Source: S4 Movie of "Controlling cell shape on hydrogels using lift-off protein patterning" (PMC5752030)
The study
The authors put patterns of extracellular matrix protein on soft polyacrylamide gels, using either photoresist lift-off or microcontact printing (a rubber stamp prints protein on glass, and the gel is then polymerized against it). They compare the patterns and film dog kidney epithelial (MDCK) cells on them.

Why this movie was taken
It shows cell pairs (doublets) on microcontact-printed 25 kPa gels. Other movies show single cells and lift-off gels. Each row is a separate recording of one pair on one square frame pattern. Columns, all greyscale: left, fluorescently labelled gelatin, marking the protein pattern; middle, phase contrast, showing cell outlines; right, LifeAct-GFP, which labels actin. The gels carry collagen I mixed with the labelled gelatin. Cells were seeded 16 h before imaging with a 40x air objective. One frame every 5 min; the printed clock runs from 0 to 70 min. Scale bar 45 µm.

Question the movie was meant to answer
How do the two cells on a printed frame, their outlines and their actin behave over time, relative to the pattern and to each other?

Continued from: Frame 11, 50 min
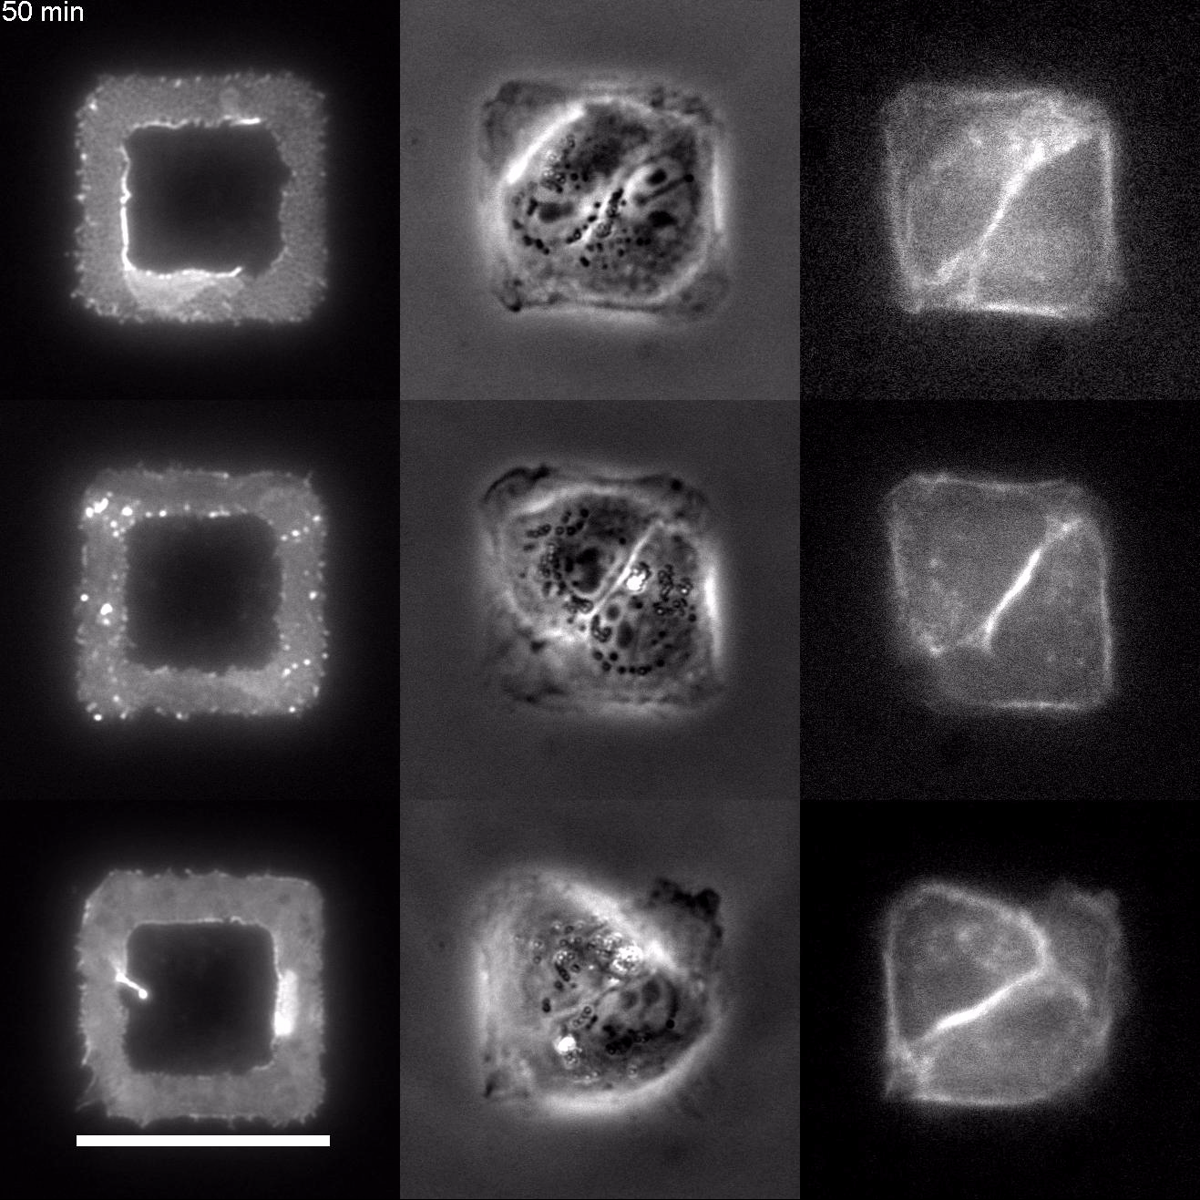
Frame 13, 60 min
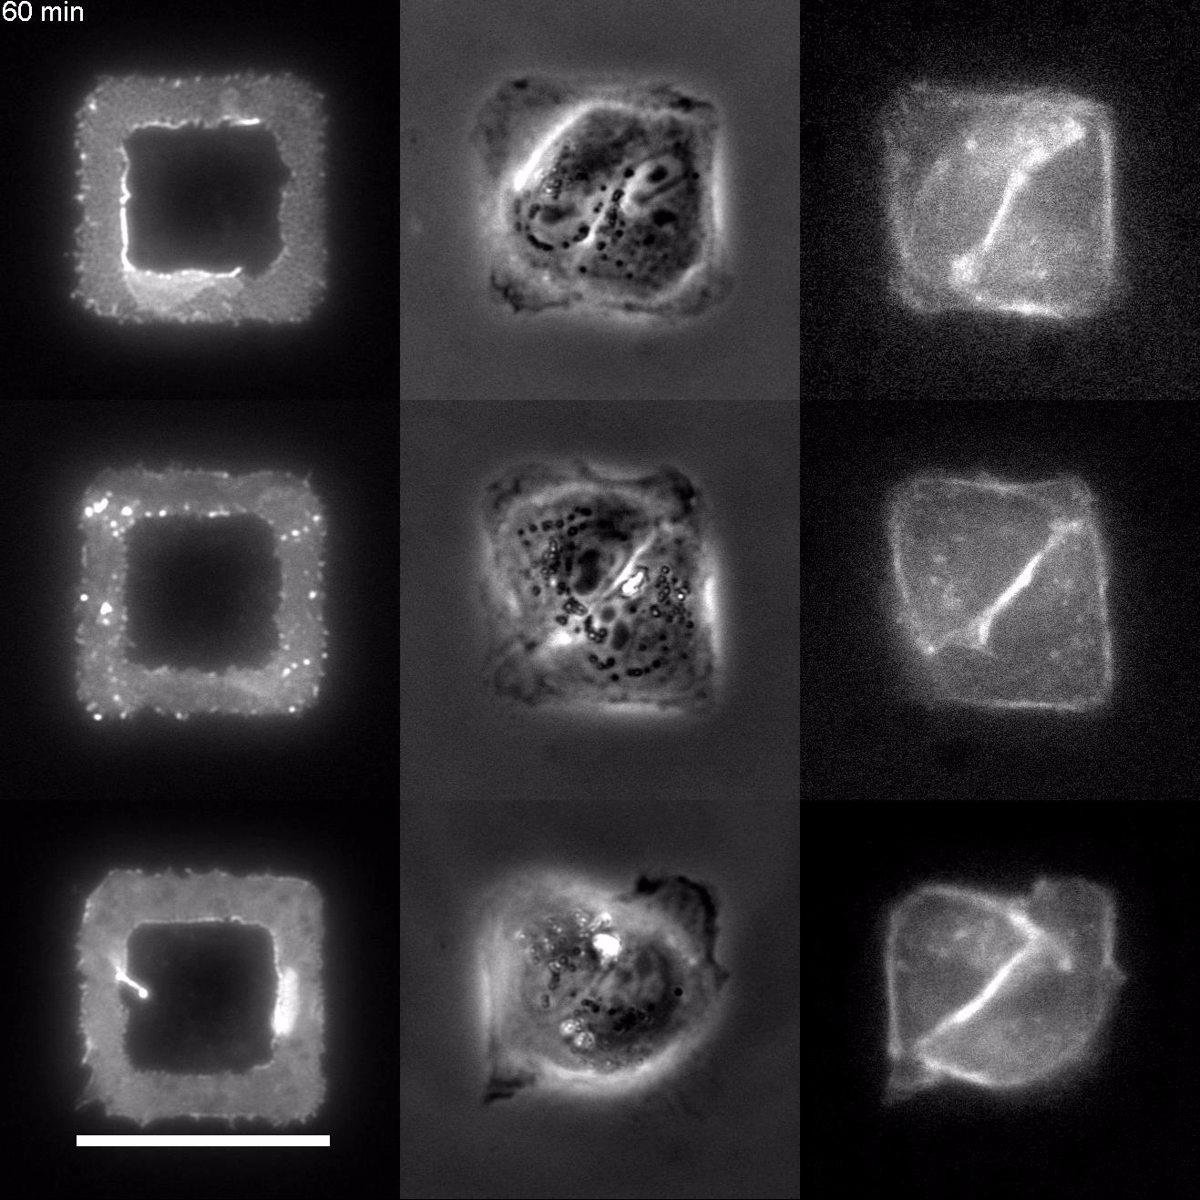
The lower pair now forms a clearer pinwheel, with each cell advancing past an opposite end of the shared junction. The lower cell's lamella fills the corner it was entering and keeps a phase-dark, ruffled margin. Behind it, the same cell gives up the lower-right corner and lifts its actin edge about 3–6 µm off the bottom border, leaving printed protein bare. At the lower-left corner, a small actin-containing fan with a dark tip spreads, probably the upper cell's new lamella. The junction tilts about 15° further counterclockwise, mainly as its leading end moves, so cadherin adhesion probably transmits the opposed traction while the pair turns as a unit.

In the upper pair, the forked junction end resolves. The strand toward the corner disappears, and actin gathers at a node set back from it, joined to the bottom border. A ruffled lamella occupies that corner; the counterclockwise turning makes the left cell its likelier owner. Local contraction or release of overlapping edges could explain the resolved fork.

The middle pair's junction turns another 5° clockwise as its left cell sharpens its leading corner, but the cell interiors turn more slowly than before.

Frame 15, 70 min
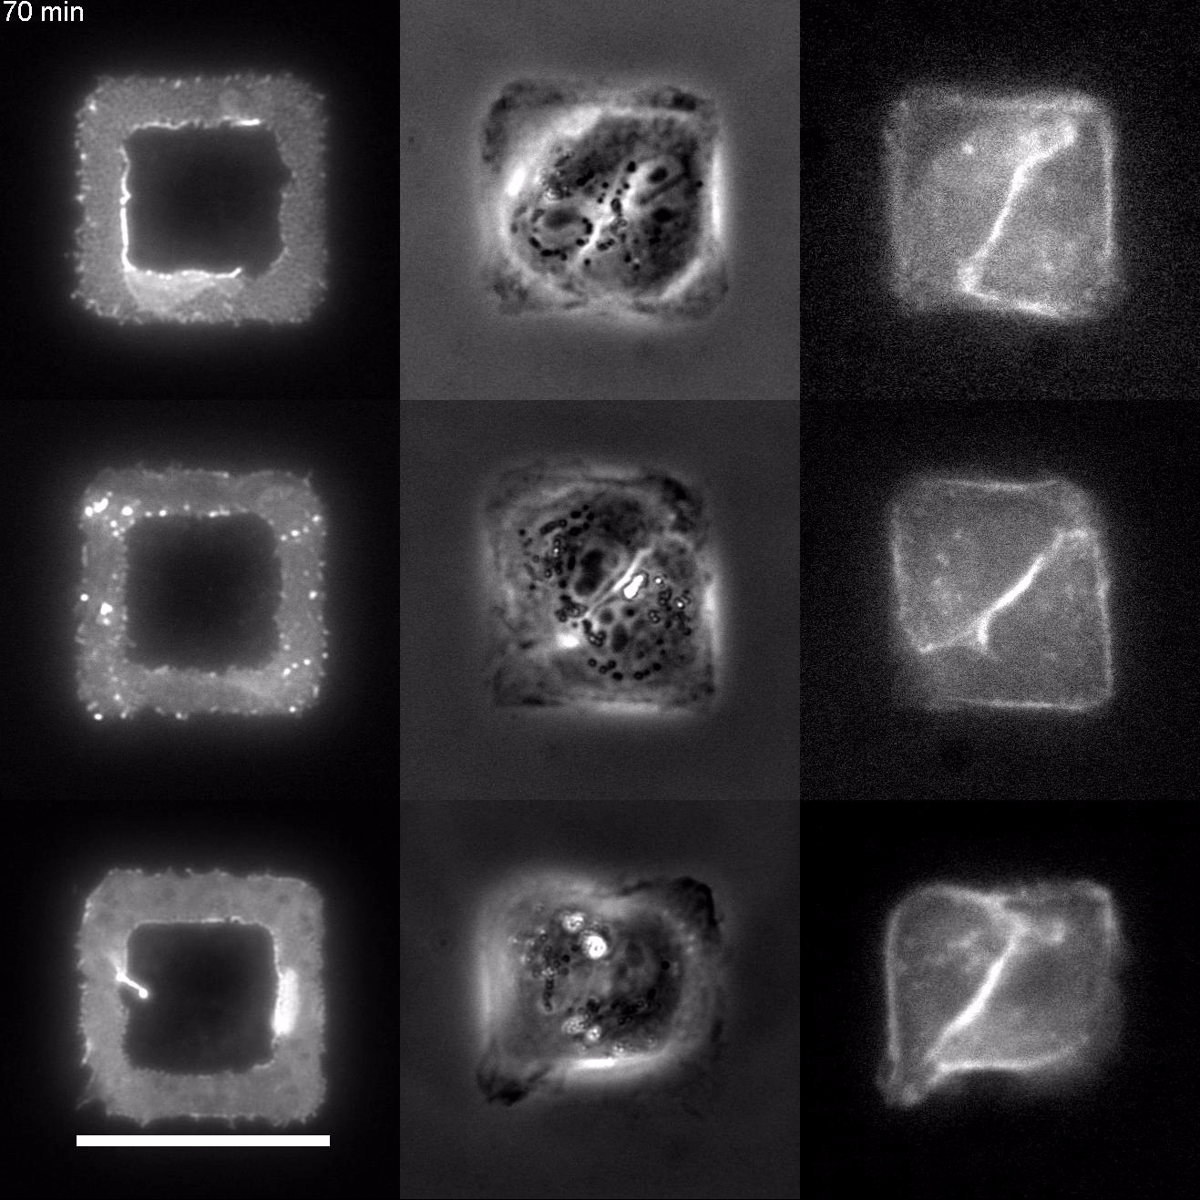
The lower pair completes another step of its partial rotation, gripping the corners it has just entered. The lower cell's lamella squares off with an actin edge along the border while its dark ruffles shrink into the corner, as expected when protrusion slows at the protein's limit. At the diagonally opposite corner, LifeAct brightens in the small fan, perhaps as new adhesions load its actin. The lower cell's trailing actin edge flattens about 5–6 µm inside the bottom border, which no cell has reclaimed, and the junction steepens another 10° or so counterclockwise without breaking.

The upper pair's turning nearly stops, but its lower node continues into a clearer oblique actin edge bounding the right cell. The lamella in the corner beyond therefore probably belongs to the left cell, giving this pair a similar Z-shaped contour.

The middle junction tilts only slightly clockwise as this pair also slows, while the left cell's top edge straightens.

Over 70 min, the unchanged frames confine the pairs without fixing their junctions; contact persists, all three pairs turn part of the way round, and none completes a turn.

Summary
Each MDCK pair grips an adhesive frame, spans the non-adhesive centre and stays joined by an actin-rich contact. Integrins and cadherins probably balance outward traction against junctional tension, but neither was labelled.

All three pairs turn slowly within their frames from the first minutes, without separating. In the middle pair, one cell vacates a lower corner by 10–20 min, its partner's thin lamella crosses it by 40 min, and the junction swings clockwise from about 8° to about 40° off upright. The lower pair spreads into its bare lower-left corner by 25 min. Its lower cell then sends a ruffled lamella into its partner's corner (40–60 min), the partner advances at the opposite corner, and the nearly level junction steepens counterclockwise by about 50° (20–70 min). By 60–70 min this lower cell has also left the lower-right corner and lifted about 5 µm off the bottom border. The upper pair's contact slides and steepens by about 40° counterclockwise, the bare lower-left corner fills at 25–40 min, and a Z-shaped actin contour forms by 70 min. The cell interiors turn in the same directions as the junctions (about 28°, 36° and 46° in the upper, middle and lower pairs), so the bodies rotate as well as the contacts. The middle and upper pairs slow late, while the lower pair speeds up. Opposed crawling along the border, coupled through the contact, best explains this.

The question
The movie answers this mostly. The gelatin frames do not move, and the pairs stay within them with actin along many free borders, but each cell's share of the square changes. Corners empty and refill, and the lower pair ends with one corner and most of one border unoccupied, so the frame sets an outer limit more than a fixed shape. The contact persists as a bright actin line while it reorients in every pair. Other work reports that pairs on square patterns usually adopt a yin-yang shape and rotate, sometimes reversing (PMC4824460). No pair here completes a turn, so sustained rotation is not shown. Three pairs cannot give typical rates, and LifeAct alone cannot measure traction, junctional tension or cadherin. Without two-coloured cells, the ownership of some lamellae remains inferred.

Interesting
1. The middle pair turns clockwise, while the upper and lower pairs turn counterclockwise. In the study's movie of pairs on lift-off gels, all three turn clockwise (interiors by about 23–64° in 60 min), so turning is not peculiar to printed frames. Direction may come from each pair's initial asymmetry, though six pairs cannot exclude a chiral bias. I am confident of the directions, but not the cause. Tracking many pairs for hours and locally activating Rac at one corner would test this.

2. Strong actin lines the contact and retracting edges, while lamellae entering corners begin faint; by 70 min the lower pair's new corners carry brighter edges. Thin sheets may claim matrix before adhesions load contractile bundles. I am moderately confident in this order, though sheet thickness also affects brightness. Imaging paxillin and myosin II with traction microscopy, with and without blebbistatin, would test it.

3. A phase-bright body stays beside the middle junction from 0 to 70 min while the contact tilts. It could be a vacuole, a cleft or an early apical compartment. I am sure it persists but unsure of its identity. Podocalyxin and ZO-1 staining, confocal sections and extracellular dextran would distinguish these.

